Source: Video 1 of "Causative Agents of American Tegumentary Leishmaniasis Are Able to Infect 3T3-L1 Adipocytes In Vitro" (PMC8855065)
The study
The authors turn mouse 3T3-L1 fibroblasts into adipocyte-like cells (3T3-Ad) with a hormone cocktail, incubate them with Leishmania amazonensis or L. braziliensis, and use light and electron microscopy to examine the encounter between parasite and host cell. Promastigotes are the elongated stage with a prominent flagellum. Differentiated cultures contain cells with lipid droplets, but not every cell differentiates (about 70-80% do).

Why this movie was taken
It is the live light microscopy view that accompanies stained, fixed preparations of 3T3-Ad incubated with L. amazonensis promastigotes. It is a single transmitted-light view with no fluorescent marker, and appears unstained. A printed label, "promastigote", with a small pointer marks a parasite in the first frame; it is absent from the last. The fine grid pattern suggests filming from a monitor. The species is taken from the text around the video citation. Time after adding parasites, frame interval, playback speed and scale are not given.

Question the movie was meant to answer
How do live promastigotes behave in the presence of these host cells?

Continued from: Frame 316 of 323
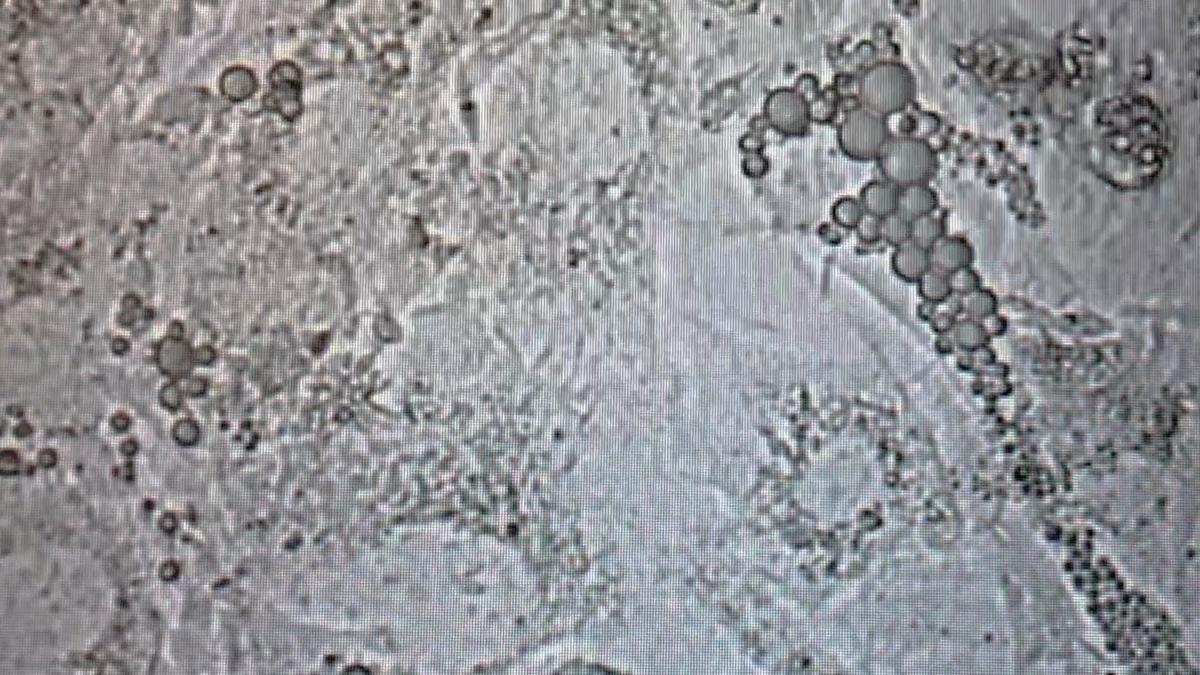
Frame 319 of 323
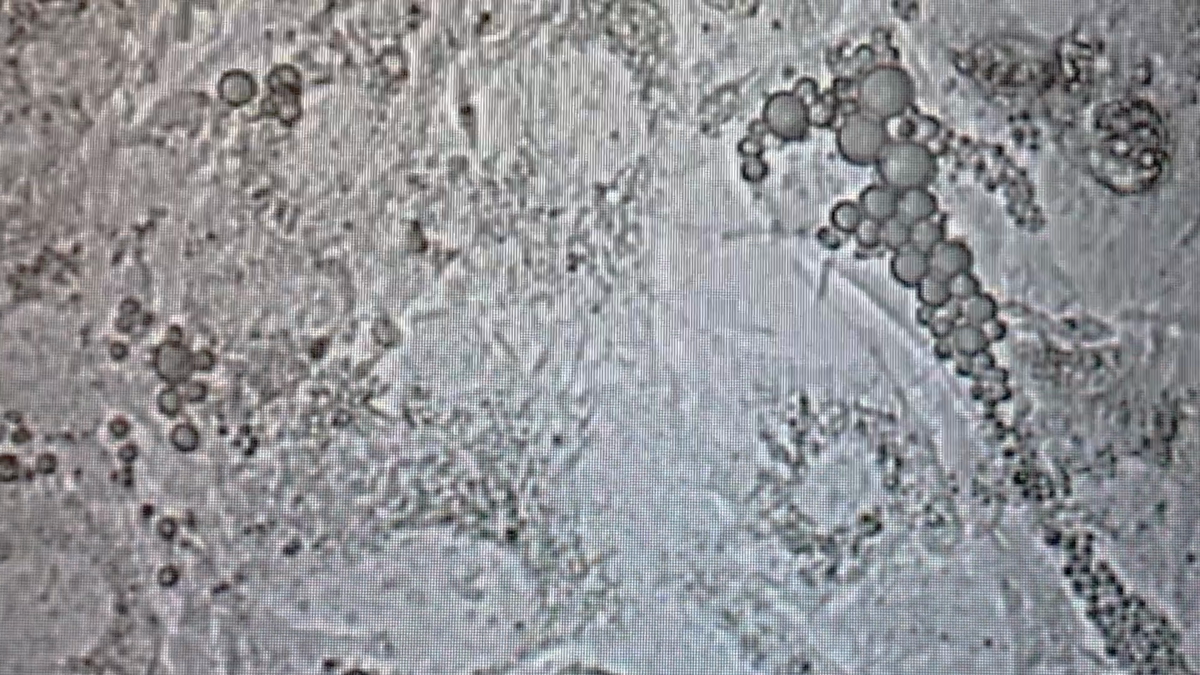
The labelled promastigote stays posed beside the adipocyte's small droplets and at most leans by a few degrees. Its near end holds the same relation to the droplets. A lean this small fits a cell held at one end and nudged by a weak flagellar beat during its pause, but fluid movement would do the same, so it adds little to the case for tethering.

The slender form at the edge of the granular cytoplasm leans out again, from a short, steep outline to a longer, more oblique one, while its dark granule stays put. The reversal fits a body rocking about one end and modestly favours a live parasite over a fixed host process, although the fine line is close to what the screen pattern can blur. The tuft's spokes soften around an unchanged centre, within flicker. The host droplets keep their sizes and neighbours, and no uptake or lipid response is visible.

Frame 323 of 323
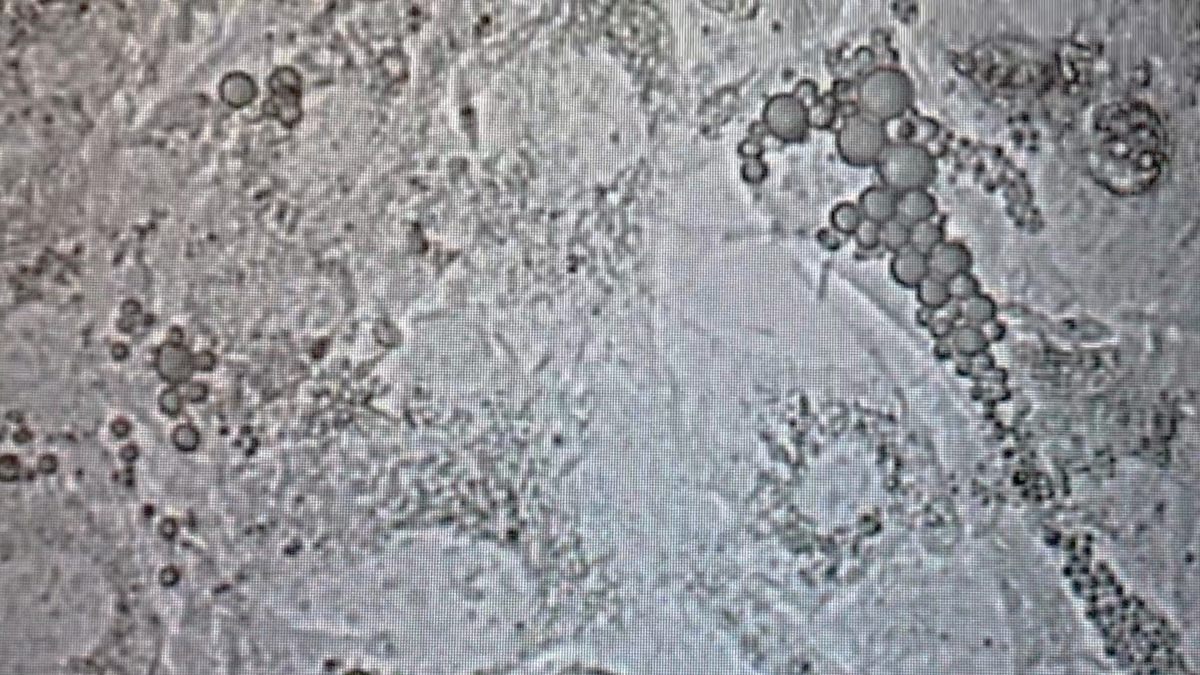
The labelled promastigote ends the movie in a pause, standing steeply with its near end beside the adipocyte's small droplets and showing no swing or travel beyond the field's slight drift. Over the whole movie it turned about that end to both sides, lay twice along the upper stretch of the host margin and once close to the lower stretch, and returned each time. This fits a live parasite held near one end and rocked in bouts, probably by its flagellum, although neither the flagellum nor an attachment was ever resolved.

Other slender bodies moved differently: one crossed the clear space early on, one shifted slowly there by about one and a half body lengths, and one at the edge of the granular cytoplasm changed pose many times. All are nearly still in these last frames. Some could be host mitochondria, which are often rod-like in fibroblasts and differentiating adipocytes, so shape alone does not make them parasites. The tuft kept a fixed centre while its members rearranged, and it remains unidentified.

The host droplets keep their sizes and neighbours to the end. The movie therefore supports persistent, motile contact or close proximity, but shows neither entry nor a lipid response.

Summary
Hormone-treated 3T3-L1 cells store triglyceride in droplets that show unstained by refraction. *Leishmania* promastigotes normally swim with an anterior flagellum, but the labelled parasite stays beside one adipocyte's small droplets and turns about the end nearest them. It rocks twice between frames 30 and 71, then swings onto the upper stretch of the host margin by frame 77 and lies there, still visible, until about frame 130. It swings back by frame 140, rocks slightly, pauses to about frame 173, and repeats the swing onto the margin by frame 184. It returns around frame 208, rocks several times to frame 270, then rests. Around frames 295-302 it swings the other way, close to the lower stretch of the margin, and is back by frame 308, where it stays. Its angle covers about 150 degrees in all. Flagellar beating against a tether would explain this, but neither is resolved. Another slender body crosses the clear space by frame 65, a third shifts slowly there, and a fourth changes pose at a cytoplasm edge. A radiating tuft beside another droplet cluster rearranges through most of the movie. The identity of these is unknown. The host droplets keep their sizes and neighbours. Real durations are unknown.

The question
The movie answers partly. The labelled promastigote remains near an adipocyte-like cell and moves without net travel, pivoting about its near end in bouts separated by pauses. Its swings can be followed at frames 61-77, 130-140, 175-184, 205-230 and 295-308, to both sides of one point. This favours a live, loosely held parasite over a passing swimmer, an inert one or one pushed by a steady current. Adhesion, flagellum-first contact and depth relative to the host cell cannot be established. No entry is seen, but one labelled parasite over an unknown time cannot exclude it or represent the population. Fibroblasts can take up promastigotes flagellum-first without membrane ruffling (PMC13061318), so a quiet host surface is weak evidence against entry.

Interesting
First, the parasite's movement comes in bouts about one end, reaching both sides of the hinge. This could mean reversible flagellar attachment to the host surface or matrix; in collagen, *L. amazonensis* also alternates moving and stationary phases (PMC3994643). I am confident of the pivot, but unsure of attachment. High-speed phase imaging with labelled flagella and host membrane, compared with paralysed-flagellum mutants and killed parasites, would test it.

Second, several unlabelled slender forms move, and the tuft rearranges around a fixed centre while its surroundings stay still. They could be promastigotes, some in a rosette, or host mitochondria and processes. I am confident of the movement and have low confidence in the identities. Fluorescent parasites with a host mitochondrial dye, a known frame rate, and parasite-free cultures would separate these.

Third, the loaded adipocyte's droplets grade from large to tiny along one tract. This could reflect local differences in droplet growth or fusion, or two overlapping cells. I am confident of the gradient, but not of its cause. Membrane and BODIPY staining, CIDEC localisation and long time-lapse would help, with infected and uninfected cultures compared for any parasite effect.

